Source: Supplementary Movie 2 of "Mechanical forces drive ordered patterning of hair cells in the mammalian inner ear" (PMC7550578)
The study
The authors image fixed cochleae and live cochlear explants from embryonic and newborn mice, and use mechanical models, to ask how hair cells and supporting cells of the organ of Corti come to be arranged as they are.

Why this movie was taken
It is part of the basic live imaging and looks at the Hensen cells, which flank the outer hair cell (OHC) region on its lateral side, at a later stage than the E15.5 explants (exact age not given in the text; E17.5 or P0 are the later ages filmed). The explant expresses ZO1-EGFP (green), which marks tight junctions and so outlines cells at the apical surface. No drug or ablation is mentioned. Single panel; by the paper's convention the lateral side is at the top (Hensen cells above the OHC region) and the inner hair cell side at the bottom. The blue dot marks a cell above the OHC region, apparently a Hensen cell; the red dot marks a rounded cell in the OHC region. The clock is in h:m, 00:00 to 09:45, 40 frames, about 15 min apart. Scale bar length not stated.

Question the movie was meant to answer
How do the shapes and positions of the Hensen cells and the cells of the OHC region compare over time?

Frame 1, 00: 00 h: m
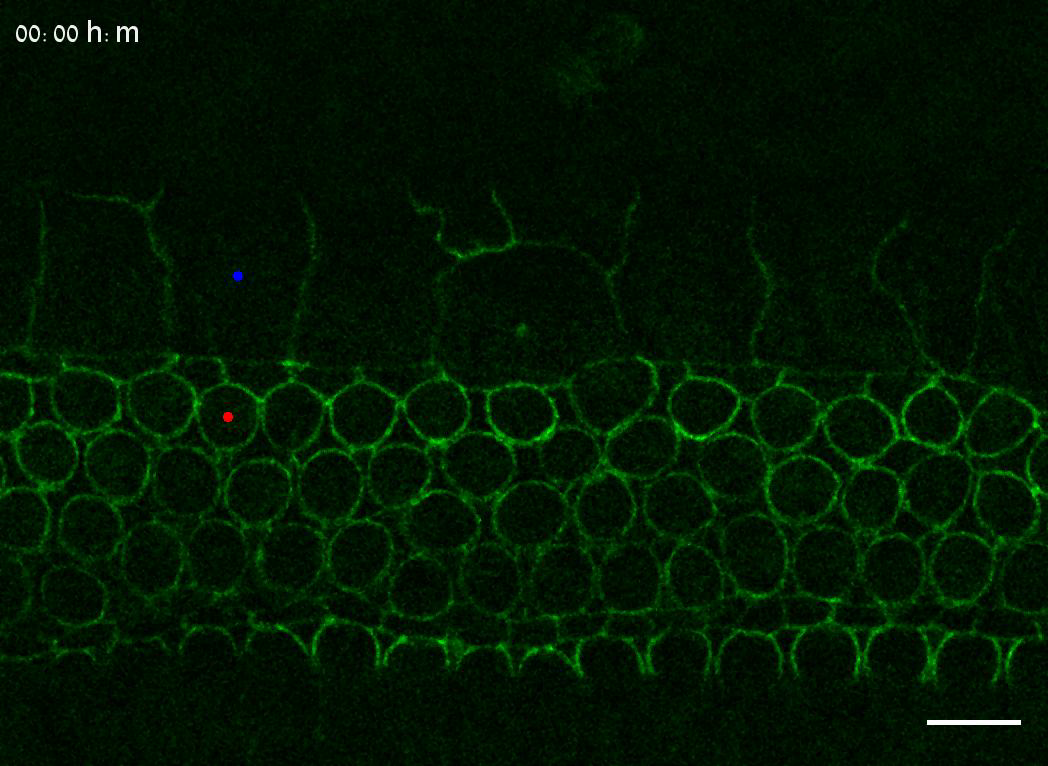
The movie looks down on the apical surface of the organ of Corti, where hair cells, which will detect sound, alternate with the supporting cells that hold them apart. ZO1-EGFP labels the tight junctions that seal neighbours together and, with the adjoining adherens junctions and actomyosin, transmit force between them. It therefore reports apical outlines rather than whole cell bodies.

The OHC region is already well ordered: rounded hair-cell outlines stand in staggered rows, mostly three deep with a fourth in places, and the supporting cells (Deiters cells at this stage) are squeezed into the narrow gaps. Such round outlines suggest hair-cell apices that resist deformation, though shape alone does not measure tension. Packing is still imperfect, with some apices larger or out of line. Narrow pillar-cell surfaces separate this region from the inner hair cells, whose arched borders are only partly in focus.

Laterally, the Hensen cells have much broader apices, with long, often wavy borders meeting the OHC region along a fairly straight interface. Their far ends fade, probably where the epithelium leaves the focal plane.

The marked Hensen cell and hair cell begin almost level along the cochlea's length, so tracking them can test whether the two populations stay in register or slide past each other while their shapes change.

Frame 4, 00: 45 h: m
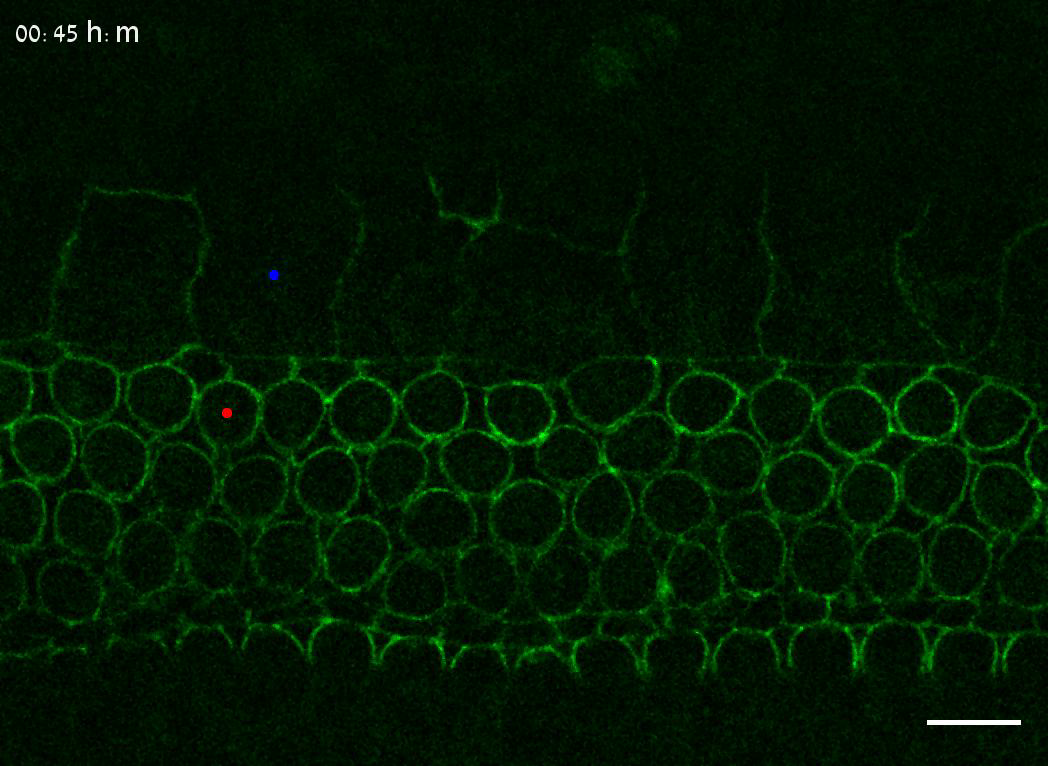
The Hensen cells are sliding along the cochlea's length past a nearly stationary OHC region. The marked Hensen cell advances steadily by about half a hair-cell diameter, while the marked hair cell barely moves lengthwise, so whole-explant drift cannot explain the offset. Nearby Hensen borders move the same way, but those farther along in that direction move less, so the Hensen sheet is deforming as it slides.

The slip is real at the interface: the junction at the leading side of the marked Hensen cell began above a supporting-cell contact and now lies between two of them. Adhesions there must be remodelling while the epithelium stays continuous. Whether Hensen cells crawl, are pulled or are pushed cannot be told from ZO1 alone.

Within the Hensen sheet, one contact between an arched cell and a more lateral neighbour shortens progressively to less than half its length, possibly leading to a neighbour exchange. The hair cells keep their round shapes and neighbours, consistent with a stiffer or more tightly held mosaic.

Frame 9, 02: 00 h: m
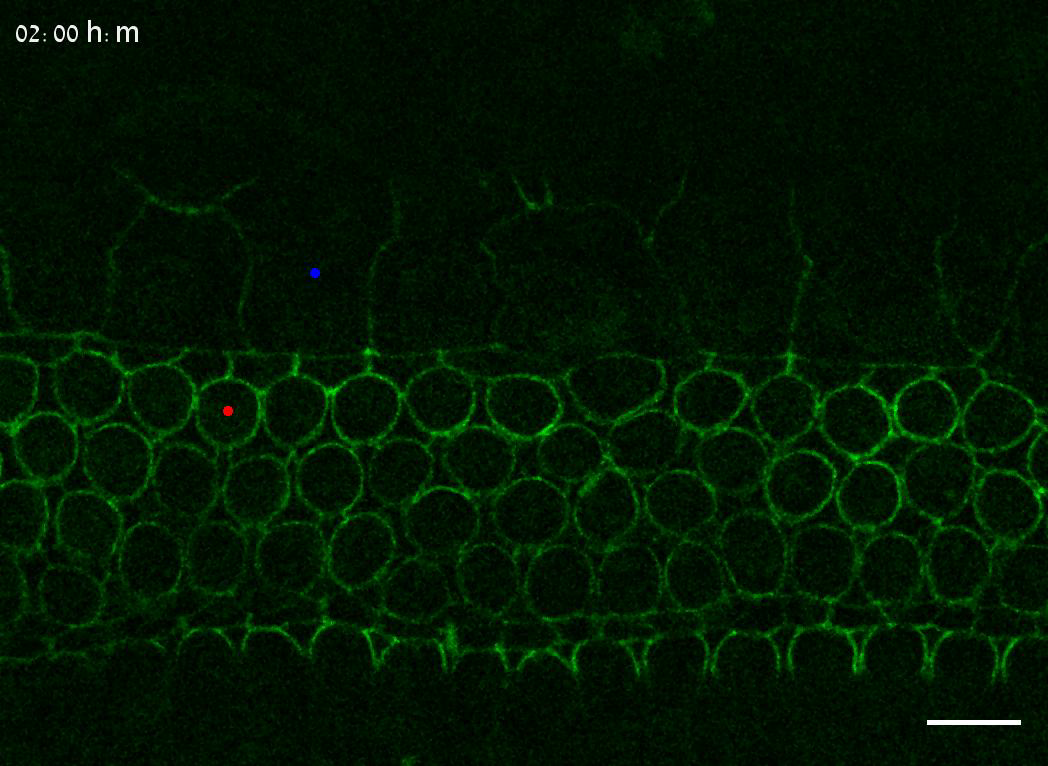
The Hensen sheet keeps sliding past the OHC region. The marked Hensen cell advances by about another two-thirds of a hair-cell diameter, no faster than before (about 0.5 diameters per hour), taking the total offset past one diameter, while the marked hair cell stays put. The borders behind and well ahead do speed up: those ahead now clearly move too, and those behind move farther, so the marked cell narrows along the interface. The sheet is translating and compressing together.

The marked cell's leading junction reaches a supporting-cell contact and stays there over the last frames, though the cell's centre keeps moving. Such contacts might briefly resist slip, but two or three frames cannot establish this.

The Hensen cell behind changes from square-ended to domed as its contact with the more lateral cell shortens and bows inward, which probably reflects a shifting balance of junctional tension and pressure. The short contact on the arched cell lengthens before shortening again, so its earlier decline was not steady, and no neighbour exchange is visible. The hair cells remain round, with the same neighbours.

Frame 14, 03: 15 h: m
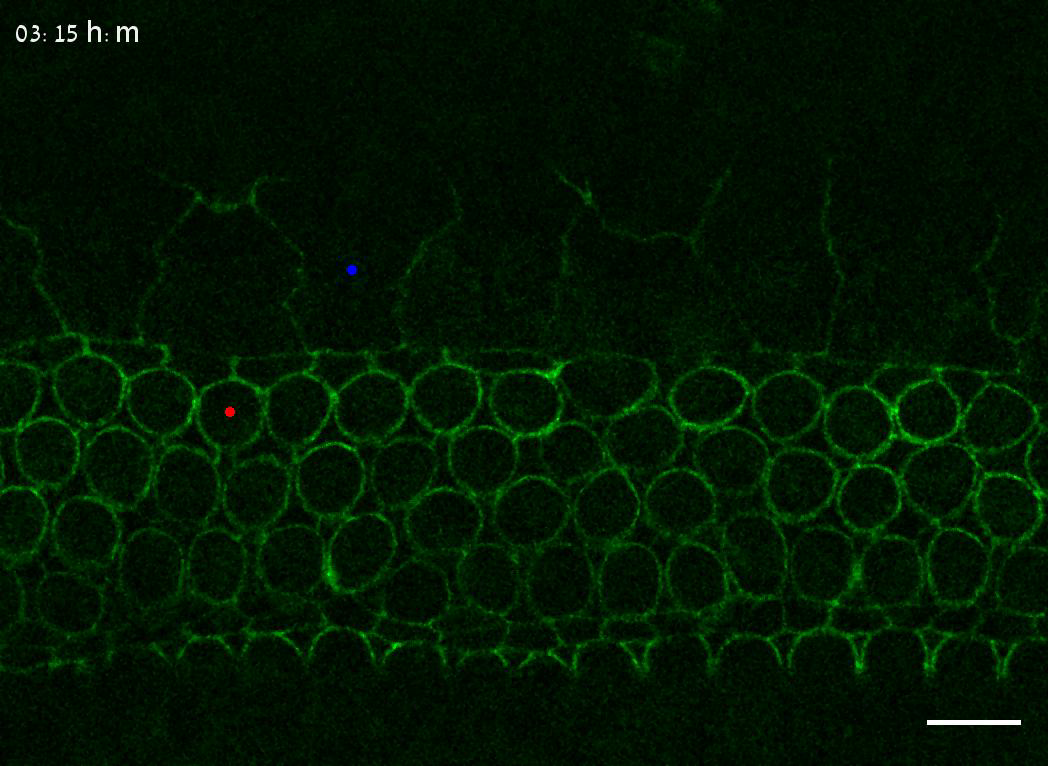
The Hensen sheet continues to slide past the OHC region, now more coherently than before. The marked Hensen cell gains about another half hair-cell diameter, bringing the total offset to more than one and a half, while the marked hair cell hardly moves. Borders well ahead now advance by a similar amount.

The marked cell's leading junction leaves the supporting-cell contact where it had paused and ends between two contacts, so any resistance there was temporary. Its trailing junction travels farther, narrowing the marked cell at the interface while the domed cell behind broadens. Compression is therefore local, with apical area possibly shifting between neighbours.

The arched cell's lateral border flattens and then sags inward, as its short contact shrinks almost to a point. That is compatible with an approaching neighbour exchange, but fading borders leave it unproven. Changing junctional tension or pressure probably drives this reshaping. The hair cells stay round and keep their neighbours, so the slip remains concentrated at the interface.

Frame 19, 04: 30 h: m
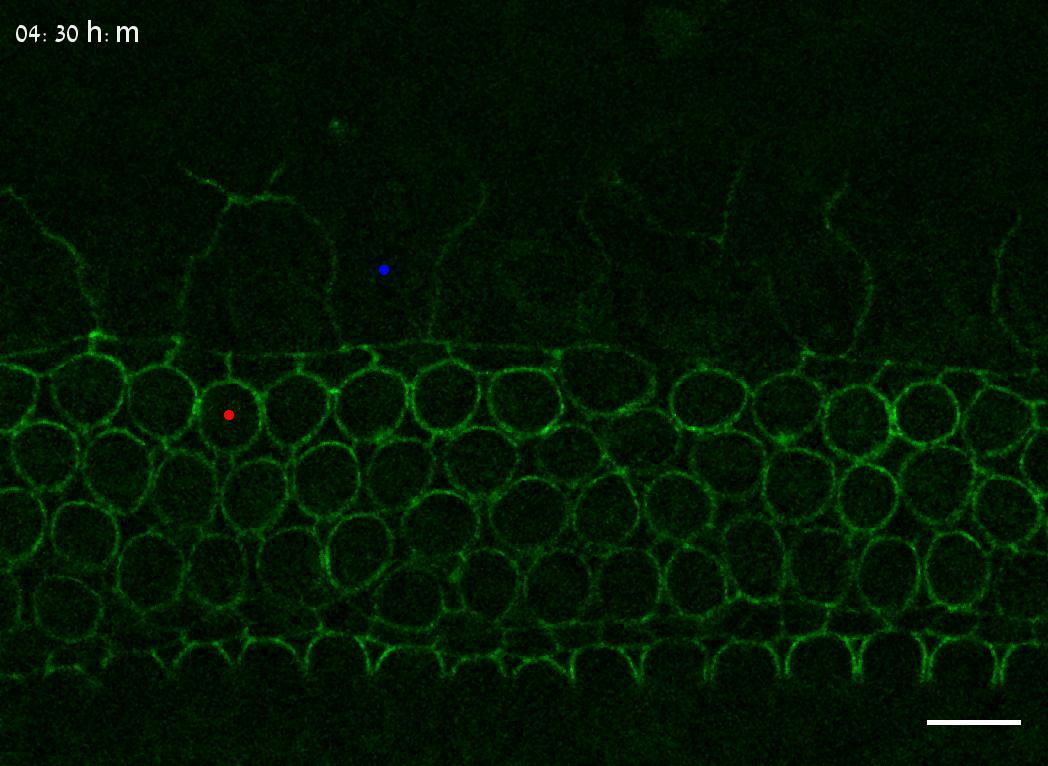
The Hensen sheet keeps gliding past the OHC region, adding about another half hair-cell diameter and bringing the total offset to roughly two. The marked hair cell stays put. The marked Hensen cell's trailing interface junction now travels only slightly farther than its leading one, so its narrowing slows without stopping. A border well ahead also moves but bows forward in its middle, so the sheet is still deforming there.

The interface now gives better evidence of transient grip. As the two Hensen junctions behind the marked cell reach supporting-cell contacts, the outer ends of those contacts shift forward although the hair cells beneath barely move. The contact just left by the marked cell's trailing junction shifts back. This suggests that junctional links drag the supporting-cell borders and then release them, although ZO1 cannot measure force.

The domed cell's lateral border straightens from its inward sag, so that bend was reversible. The arched cell's possible neighbour exchange remains unresolved because its borders fade. Hair-cell packing is essentially unchanged.

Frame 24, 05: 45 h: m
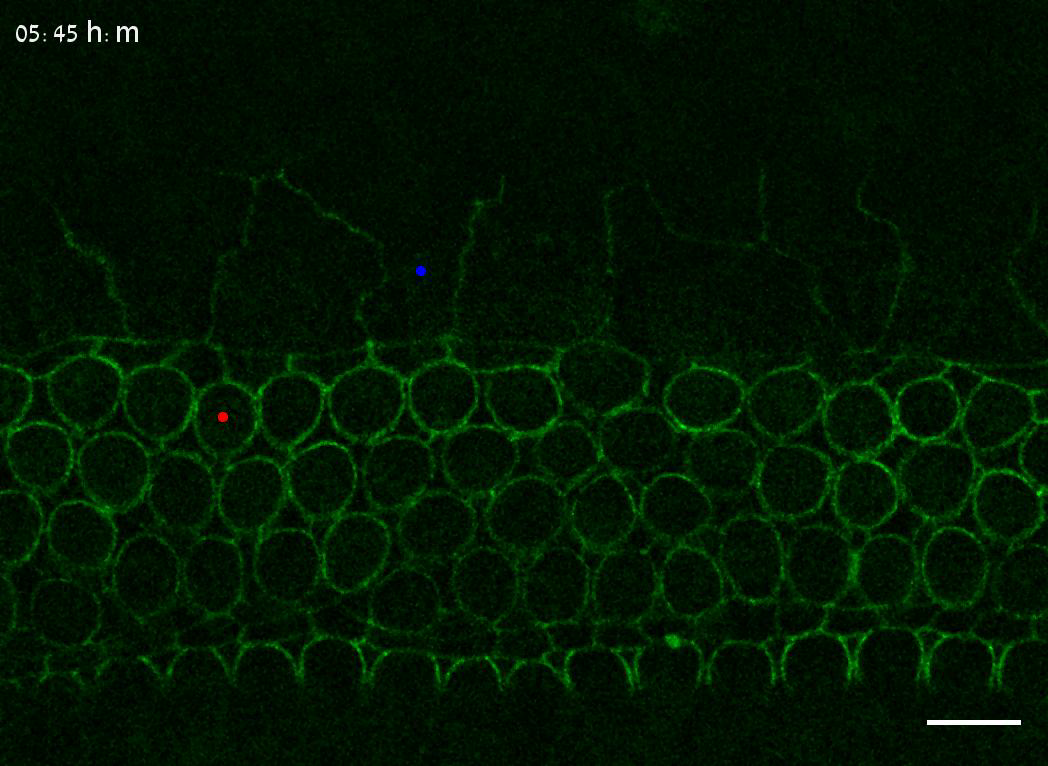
The Hensen sheet keeps sliding past the OHC region at a steady pace, adding about two-thirds of a hair-cell diameter and bringing the total offset to more than two and a half. The marked hair cell drifts slightly backward with its neighbours, so the slip exceeds the marked Hensen cell's own displacement.

The sliding cells also shear. The trailing border of the marked Hensen cell advances farther at mid-height than at the interface, where it now ends on a supporting-cell contact, leaving it kinked. Its leading junction has also reached a contact. Behind it, the contact above the marked hair cell leans back toward the arriving Hensen junction. These changes fit local grip at the interface, but the kink could also reflect pressure from the domed cell.

That domed cell becomes tent-shaped as its lateral contact shortens to roughly half, without a visible neighbour exchange. Farther ahead, one faintly outlined Hensen cell tapers toward the interface. The hair cells keep their round shapes and neighbours.

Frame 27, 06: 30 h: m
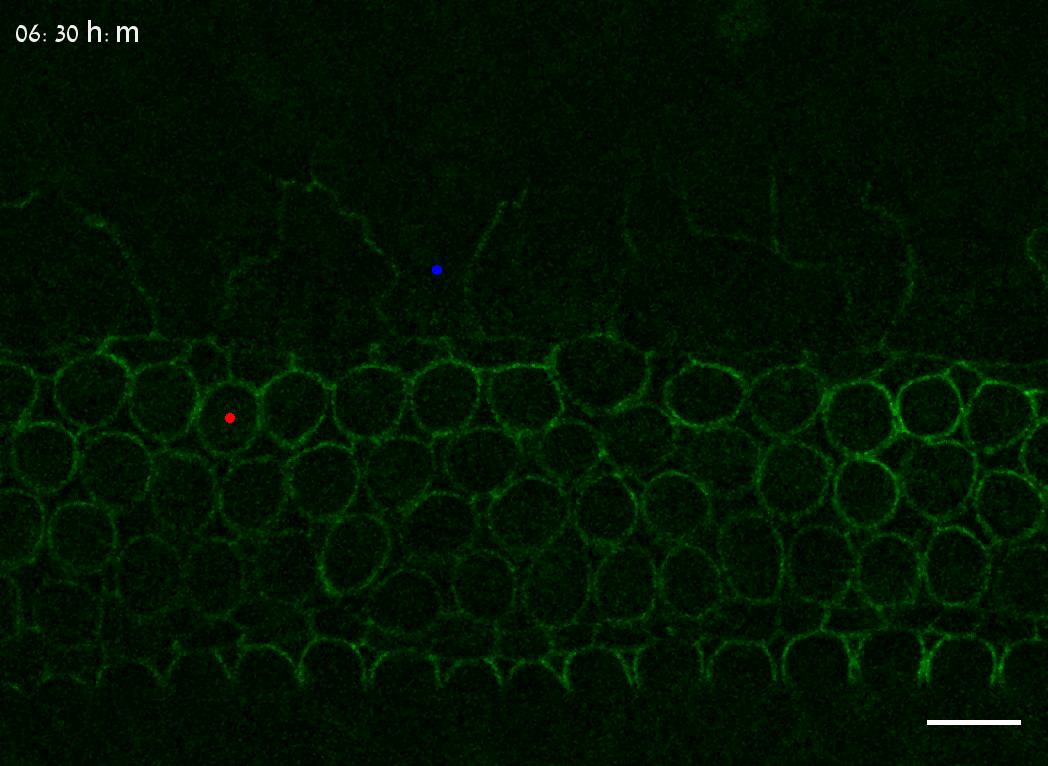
The Hensen sheet keeps moving, but its advance becomes uneven. The marked Hensen cell gains only about a quarter of a hair-cell diameter, nearly all by 06:15. Borders behind it move almost twice as far, while those well ahead barely shift. The sheet is therefore compressing lengthwise again. The marked hair cell also creeps slightly forward with hair cells behind it, reversing the earlier drift and reducing the net slip.

Grip and release at the interface look more likely. As the marked cell's trailing junction presses forward, the supporting-cell contact beneath it tilts forward by 06:00, then recoils upright by 06:15. The leading junction stays near its contact, then moves past it over the same interval. This suggests that adhesions stretch and then yield, though ZO1 cannot show the force.

The domed cell's trailing border advances mainly in its upper part, increasing its kink and suggesting continued drag near the interface. Fainter signal makes the final junction positions less certain. Hair-cell packing is unchanged.

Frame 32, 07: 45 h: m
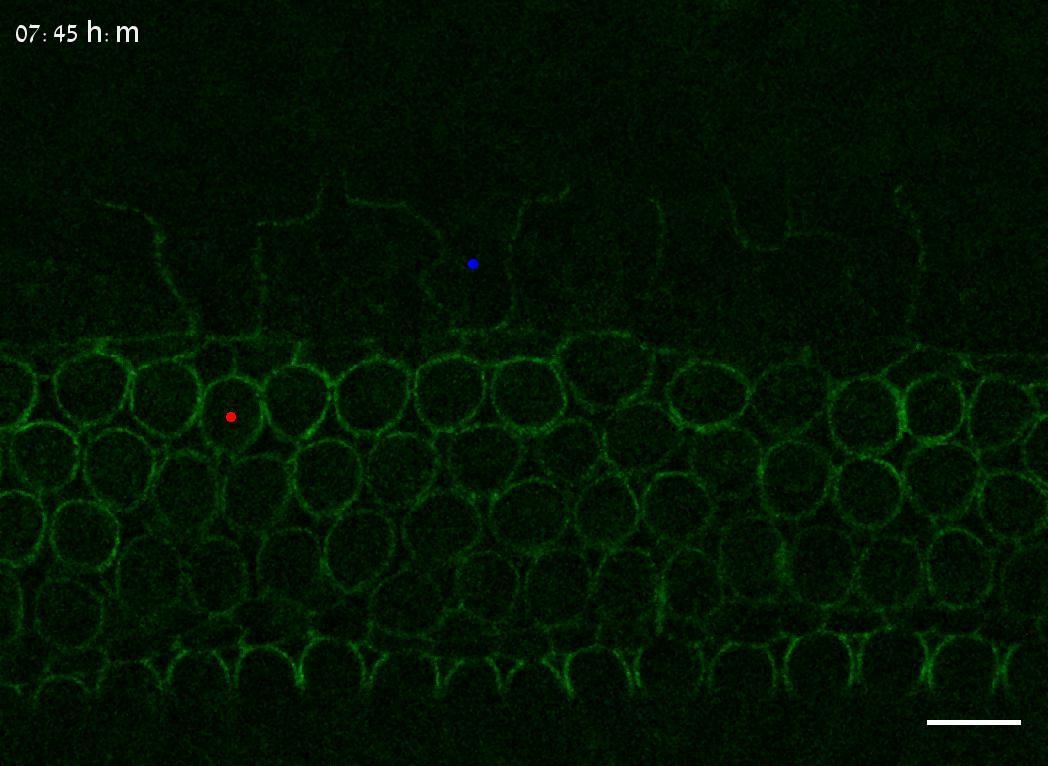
The Hensen sheet around the marked cell regains a more coherent slide. The marked Hensen cell advances about another half hair-cell diameter, bringing its total slip to around three and a half, while the marked hair cell barely moves. The borders behind it and the next border ahead of it advance similarly, so the lengthwise compression seen earlier eases there. Well ahead, the bowed border lags: its middle gains only about a tenth of a diameter and its foot about a third, so the Hensen cells between are still being compressed.

Interface-facing parts of some lagging Hensen borders now catch up. The marked cell's leading border becomes nearly upright as its lower part moves farther than its upper part. Far ahead, the bowed border straightens as its ends advance more than its middle. The domed cell's trailing border also becomes upright near the interface, its kink shifting laterally. Release of local grip followed by relaxation could explain these changes, as could altered pressure between neighbours.

Strain persists locally: the marked cell's base appears narrower, and the arched cell's lateral border sags into a deeper U. Temporary overall dimming obscures the order of events. Hair cells remain round, with the same neighbours.

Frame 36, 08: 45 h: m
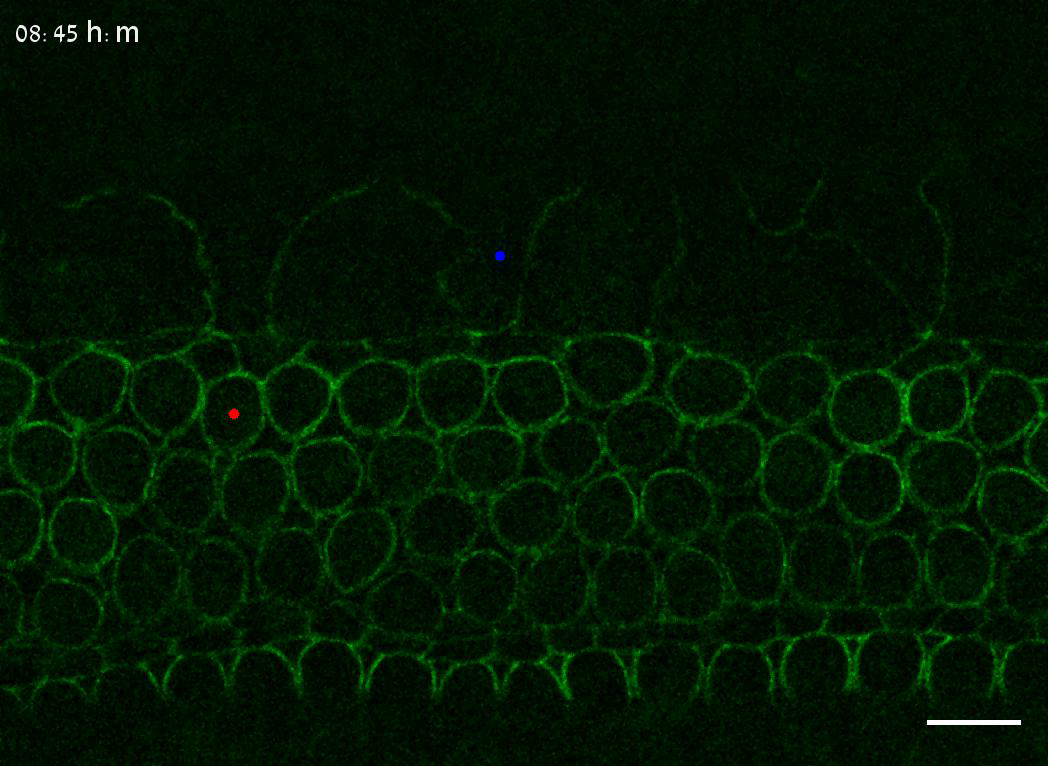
The Hensen sheet keeps sliding, but more slowly: the marked Hensen cell gains about a third of a hair-cell diameter on its nearly stationary hair-cell partner, bringing the total slip close to four.

Grip at the interface shows best well ahead of the marked cell. There a Hensen junction meets a supporting-cell contact, whose outer end is drawn forward and slightly laterally until 08:30, farther than the hair cells beneath it shift, then eases partly back. Junctional links are probably pulling on this border, although ZO1 cannot measure force. An oblique Hensen border, now easier to trace, converges on the same point, so the cell it bounds has little or no contact with the interface. Its neighbour exchange remains unproven.

The domed cell's angular lateral outline rounds into a smooth arch, and the border behind it bows forward between 08:30 and 08:45. Both feet advance less than the borders above them, consistent with interface drag plus altered pressure or tension. The hair cells keep their shapes and neighbours.

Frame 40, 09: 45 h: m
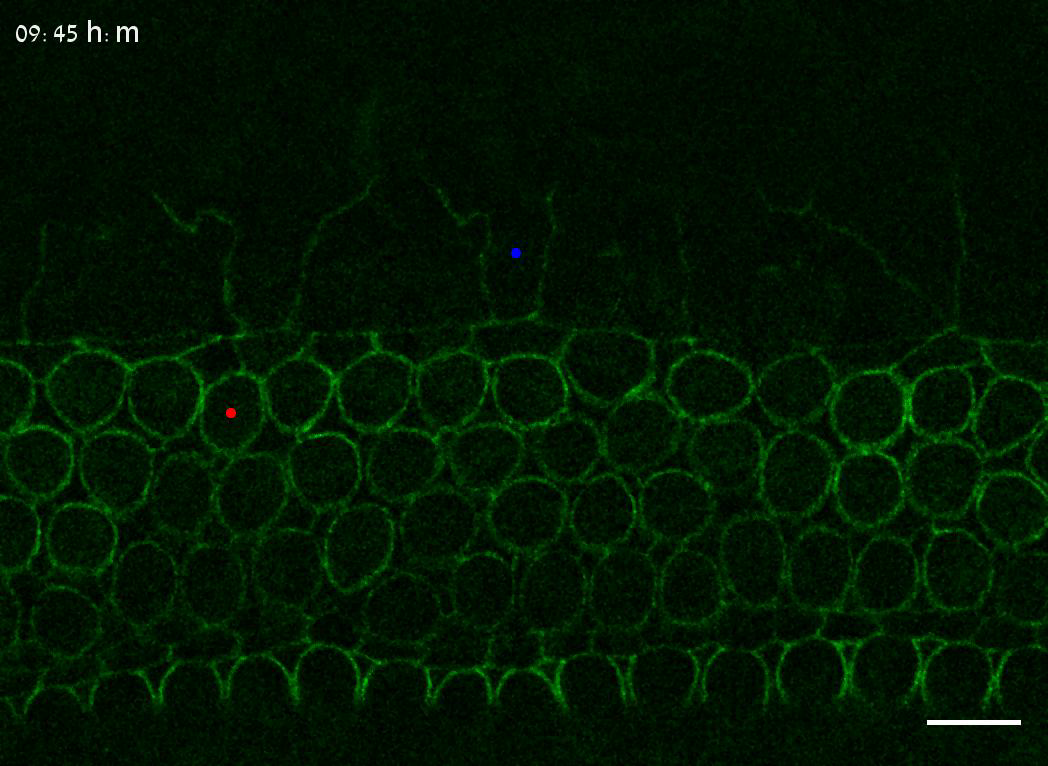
The Hensen sheet stays in motion to the end of the movie. The marked Hensen cell gains only about a quarter of a hair-cell diameter, mostly after 09:30, while borders behind it move up to twice as far. Its total slip reaches a little over four. Its trailing border swings upright, narrowing the cell at mid-height, so the sheet compresses locally again as it advances.

Grip now recurs at separate places along the interface. Well ahead, the supporting-cell border held at the Hensen junction is drawn forward again and visibly lengthens, while its hair cells barely move. The contact above the marked hair cell also swings upright as the Hensen junction passes, and the interface tents laterally beneath the marked cell's leading junction. Junctional links probably transmit these pulls, though ZO1 cannot measure force.

Far ahead, the bowed border straightens and the arched cell's lateral sag becomes shallower, so those bends were largely reversible; no neighbour exchange is proven there. The hair cells remain round with the same neighbours, but the mosaic has not been static: since the start, the outermost hair cells have crept laterally and the inner hair cell borders medially, spreading the organ across its width by about a fifth. The Hensen cells have thus slid and reshaped beside a mosaic that widened slowly yet kept its order.

